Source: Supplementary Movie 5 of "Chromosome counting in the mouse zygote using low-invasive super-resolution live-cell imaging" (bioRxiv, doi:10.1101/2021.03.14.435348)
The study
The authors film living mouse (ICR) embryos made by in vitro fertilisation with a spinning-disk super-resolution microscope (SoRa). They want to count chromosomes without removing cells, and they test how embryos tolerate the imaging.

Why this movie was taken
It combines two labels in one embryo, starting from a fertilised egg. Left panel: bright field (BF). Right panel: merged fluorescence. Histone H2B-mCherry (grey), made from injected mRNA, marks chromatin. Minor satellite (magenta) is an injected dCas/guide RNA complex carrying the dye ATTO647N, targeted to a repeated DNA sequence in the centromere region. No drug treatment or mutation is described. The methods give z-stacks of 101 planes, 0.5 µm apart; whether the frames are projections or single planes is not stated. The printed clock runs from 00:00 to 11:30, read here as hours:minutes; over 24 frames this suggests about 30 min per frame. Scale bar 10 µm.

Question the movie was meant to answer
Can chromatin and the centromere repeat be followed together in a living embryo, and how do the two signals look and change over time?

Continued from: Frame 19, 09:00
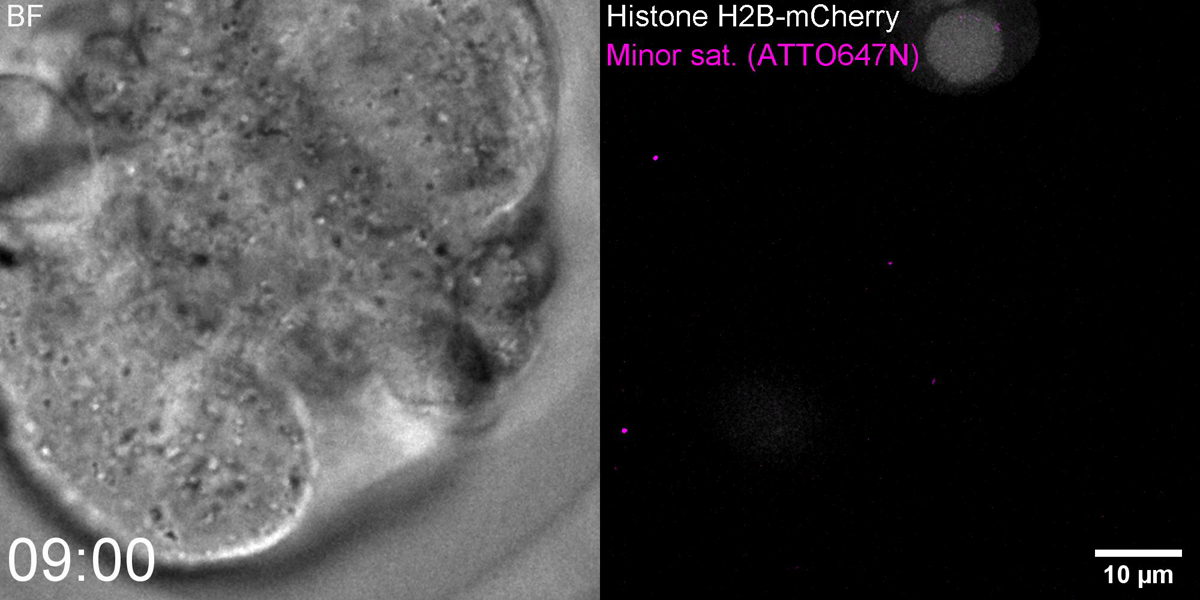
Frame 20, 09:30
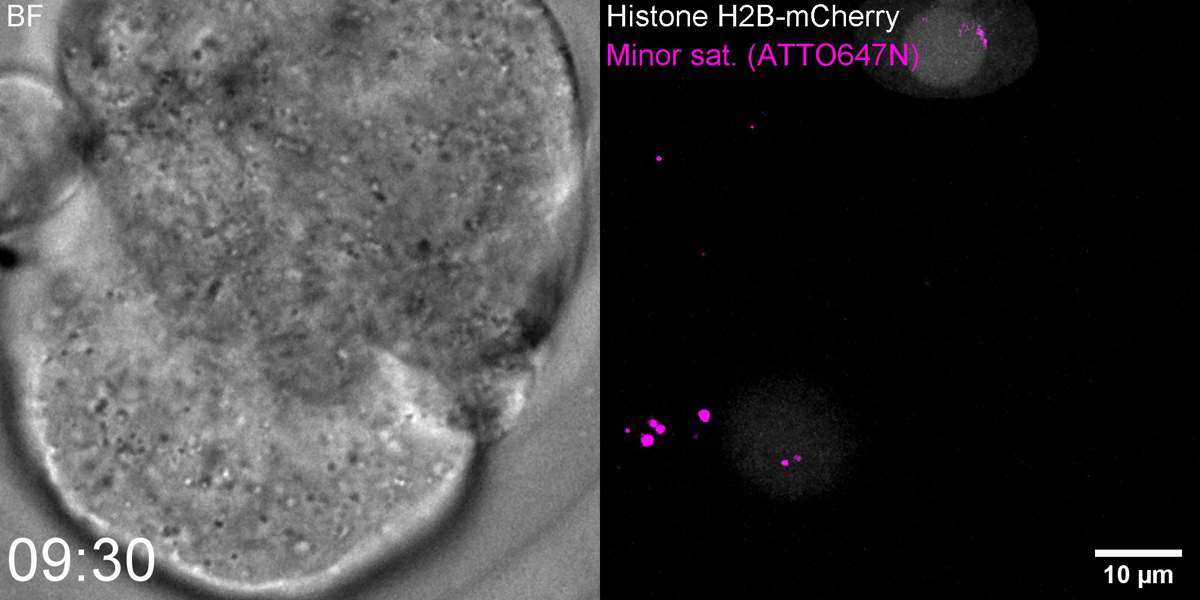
The two-cell embryo remains in interphase, and its blastomeres are settling into a broader fit. The lower cell, a narrow lobe beside a clear gap at 09:00, now spreads toward its sister, leaving only a small notch between them. Cortical relaxation after cytokinesis could allow this, but further rolling or a different focal plane could also change these outlines. The body in the notch is now a ragged wedge, so I suggested a polar body there too readily; the smooth round body on the opposite side fits one better.

In the better-seen nucleus, H2B-mCherry is shifting from the precursor body to the chromatin: the disc was over four times brighter than its surroundings at 09:00 and is now under three, because the disc dims while the rest brightens. Depth alone should change both the same way. The nucleus is also wider, now about 21 µm, perhaps from swelling or a tilted view. Satellite foci are again visible along one side of the disc, which makes probe loss or bleaching an unlikely cause of their absence at 09:00.

The sister nucleus shows a clearer outline and two foci. Large satellite-channel clumps beside it show no H2B-mCherry, so probe aggregates are likelier than chromosomes.

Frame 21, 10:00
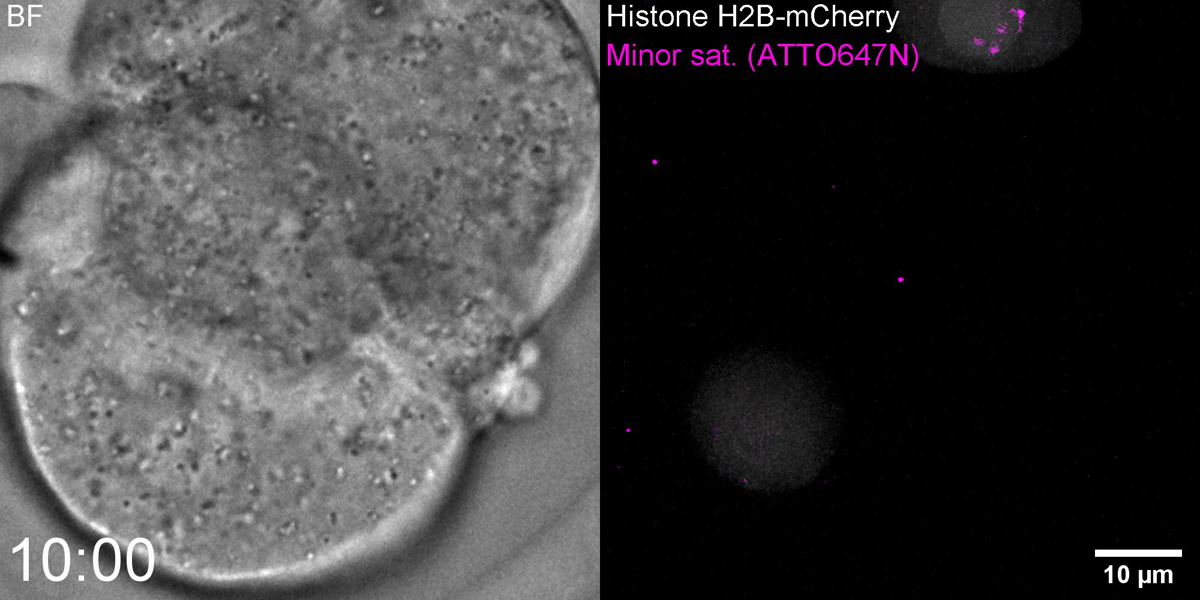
The two-cell embryo is still in interphase and probably still rolling: the better-seen nucleus has moved several micrometres outward while its sister has shifted the opposite way sideways. The broad fit between the blastomeres persists.

In the better-seen nucleus, satellite foci now spread in an arc along the side and lower edge of the large H2B-filled disc. A turn could have exposed more of the rim, and because the whole nucleus moved, the foci travelling with the disc does not by itself show attachment. The disc keeps dimming relative to the chromatin, to about twice its level, so histone is probably still leaving the precursor body.

The sister nucleus now measures about 17 µm, against 14-15 µm before. Import-driven growth fits, but so does a more central view. Its two foci are gone apart from one faint point, and the clumps beside it have also disappeared, as expected if aggregates drift out of the imaged depth.

The wedge in the notch now shows several small round vesicles. A fragmenting polar body is again plausible, though cortical blebs are possible. Missing H2B-mCherry cannot exclude it, since a polar body formed before injection would lack the mRNA.

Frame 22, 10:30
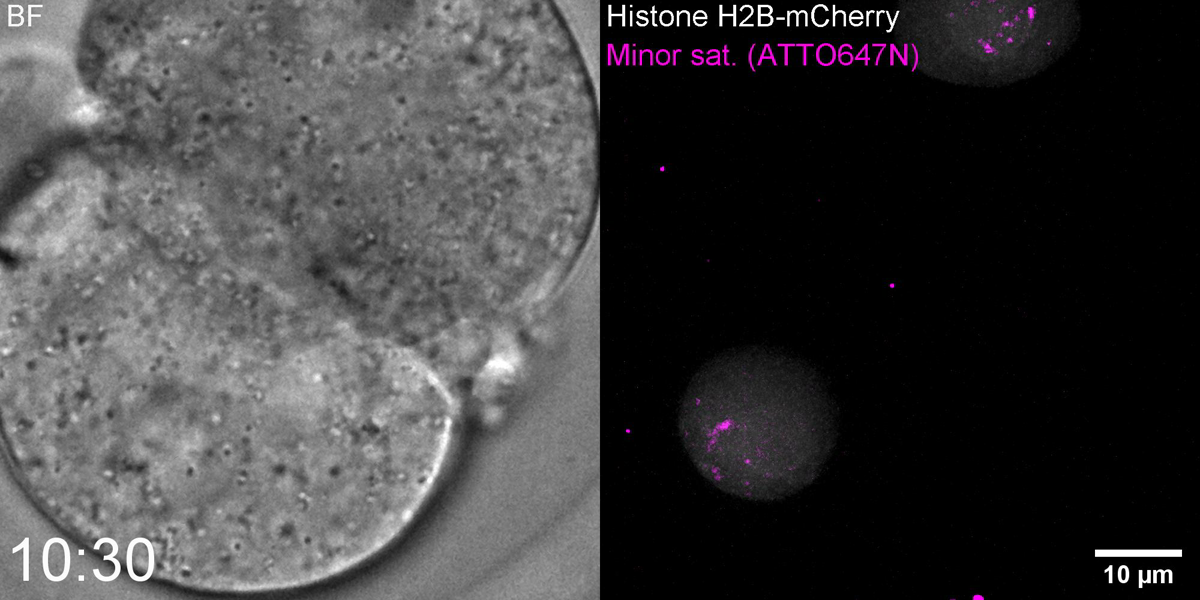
The two-cell embryo remains in interphase, and both daughter nuclei clearly keep satellite-labelled centromeres. The lower blastomere's nucleus, almost unlabelled at 10:00, now shows one large patch and more than a dozen smaller foci, while its H2B-mCherry edge has sharpened. So many foci appearing within 30 minutes fits a turn of the embryo or nucleus bringing them into the imaged depth better than new probe binding. These foci again favour the half facing away from the sister, as at 08:00, so the anaphase imprint may persist, although depth could hide others. The bright H2B-filled discs this nucleus held at 08:00 are no longer distinct although it is well seen again, so its precursor bodies have probably lost their free histone too; attachment to a body cannot be judged there.

This nucleus is now about 18 µm wide, so growth by import remains plausible, as does a more central view. In the sister nucleus, foci are more dispersed and the disc is less than twice as bright as its surroundings with a soft edge, continuing its gradual fading, though a changed view may add to this.

The vesicles in the notch have shifted and blurred, leaving their identity unresolved.

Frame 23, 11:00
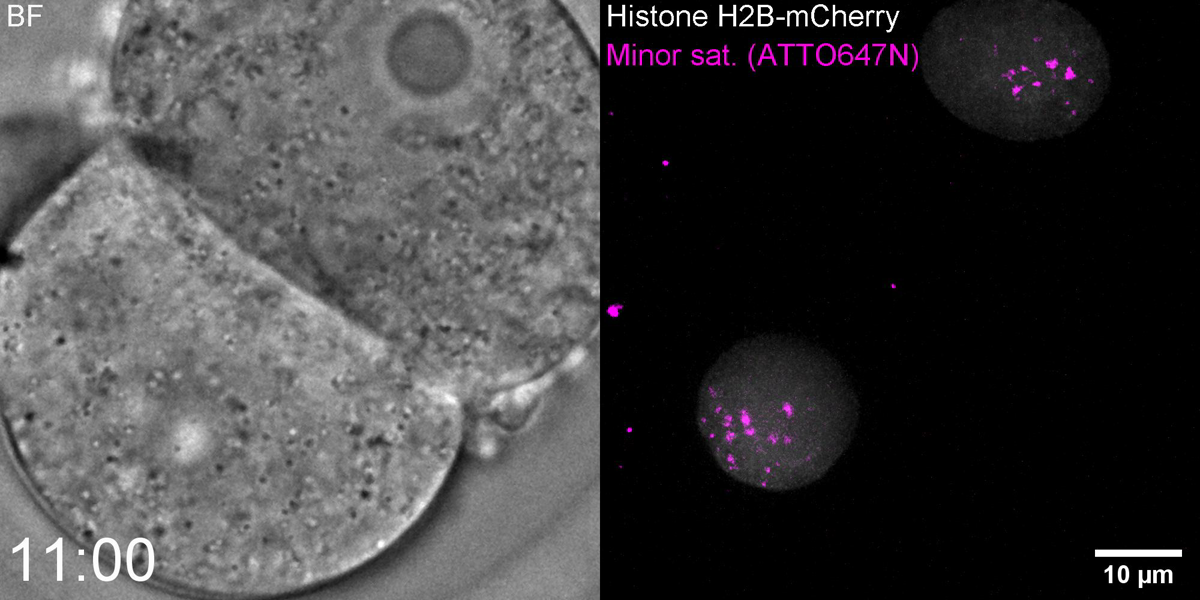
The two-cell embryo remains in interphase, with chromatin still diffuse in both nuclei. The upper nucleus has come more fully into view, oval and about 21 µm across; the nucleolus precursor body in bright field is still 9-10 µm wide. H2B-mCherry no longer fills it as a bright disc, with only a shallow rise left where the body lies. The body therefore persists while its histone content falls, completing a gradual fade since 08:30 during which the surrounding chromatin brightened. This fits stored histone moving into chromatin as the nucleus rebuilds, though depth may contribute. Satellite foci sit on the body's lower side and rim, supporting continued centromere association.

In the lower nucleus, still about 18 µm wide, foci are brighter and more numerous but keep mainly to one half. Better focus or clustering could explain this, while persistence favours a lasting anaphase imprint.

The blastomeres now meet along a sharp, nearly straight boundary, fitting separate membranes pressed together by similar cortical tension. This suggests cytokinesis is complete, although a thin bridge cannot be excluded and focus may have sharpened the boundary.

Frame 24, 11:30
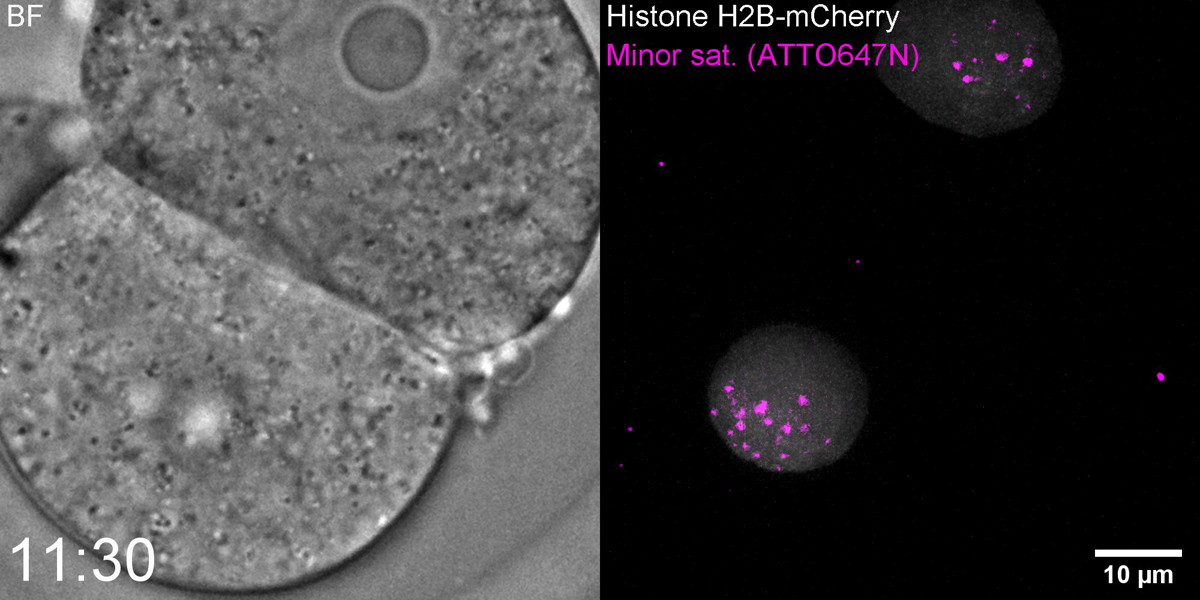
The two-cell embryo stays in interphase, with diffuse chromatin in both nuclei and no sign of a second mitosis, as expected only a few hours into the mouse's long second cell cycle. The embryo is turning as a unit: the boundary between blastomeres tilts by nearly 10° but stays sharp and straight, the nuclei shift in opposite directions, and specks outside stay put. The vesicles in the notch turn too, so they are probably attached. The nuclei now lie only about 45 µm apart in projection, so they may have settled nearer their cells' centres, unless the turn foreshortens the distance.

In the upper nucleus, the main satellite foci and the precursor body travel about 5 µm, but so does the whole nucleus, so this shows only that their arrangement is kept. The foci look fewer and rounder; clustering is possible, but so is a changed view.

The lower nucleus's foci keep their pattern around two bright spots in bright field, probably out-of-focus precursor bodies. The one-sided pattern I tied to anaphase may partly reflect where these bodies lie, although two-cell mouse nuclei are known to keep a Rabl-like polarity (PMC3517311).

Both labels thus remained trackable through one division, though the satellite signal is uneven and depth-dependent.

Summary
Two separate parental genomes replicate in their own pronuclei, condense, and join for one division before each daughter rebuilds an interphase nucleus; the movie follows most of this except replication. From 00:00 to about 05:00 the zygote stayed in interphase, with satellite foci clustered around the nucleolus precursor bodies and weaker in one pronucleus. H2B-mCherry began to rise inside these bodies at about 01:30, was clear there by 03:00, and marked ragged chromatin at 05:30, probably early prophase. By 06:00 the chromosomes were distinct and the bodies and pronuclear outlines were gone, so the envelopes had probably broken down. The genomes shared one array at 06:30 and a metaphase plate at 07:00. Anaphase fell between frames; by 07:30 satellite foci led two separated chromatin masses with trailing arms. Round nuclei had re-formed by 08:00, again with H2B-filled discs. Both blastomeres then stayed in interphase to 11:30 as the embryo turned. In the better-seen nucleus the disc faded gradually, from about five times its surroundings at 08:30 to 1.4 times at 11:00, while the chromatin brightened and the precursor body persisted; satellite foci stayed near it.

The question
The movie answers this partly. Both labels can be followed together from 05:30, through condensation (06:00), metaphase (07:00) and segregation (07:30), and into both daughter nuclei (08:00 to 11:30). The foci's places at thread ends, in the metaphase line and at the leading edges fit centromeres and support the probe's specificity. Before 05:30 H2B marked mainly precursor bodies, so only the satellite signal reported on chromatin. Afterwards H2B changed to strands, chromosomes and, after a second disc phase, diffuse nuclei, while the satellite signal changed from patches to foci and back to clusters. Foci were uneven, sometimes vanished with depth (09:00), and were accompanied by probable aggregates. Thirty-minute sampling missed anaphase, and individual centromeres could not be counted or tracked.

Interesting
First, H2B-mCherry filled precursor bodies before it marked chromatin, and discs returned after division, then faded over about two and a half hours. The study's companion movie of H2B-mCherry alone also shows filled discs after division that fade, so leakage from the satellite dye is not the cause. The bodies may hold histone not yet in nucleosomes, as nucleoli hold overexpressed H2B in other cells (PMC6165600). I am fairly confident that the discs are H2B-mCherry, moderately that they are free histone. Photobleaching recovery could test its mobility, with free mCherry and uninjected embryos as controls.

Second, one pronucleus carried much weaker satellite signal from the start, and the diffuse probe haze in its nucleoplasm was weaker too. That favours unequal probe entry or depth over repeat content, though parental chromatin may also differ; H2B was dimmer there as well. My confidence is low. Fixed-embryo FISH and CENP-A staining, with a parental marker and several embryos, would separate these.

Third, satellite foci gathered near precursor bodies before and after division. Re-formed bodies may anchor centromeres, while the lower nucleus's one-sided pattern may also retain anaphase orientation, as known for two-cell nuclei (PMC3517311). I am fairly confident of the association, less so of anchorage or orientation, because foci and body moved only with the whole nucleus. Faster three-dimensional tracking from anaphase, and embryos from oocytes with the bodies removed, could test both.

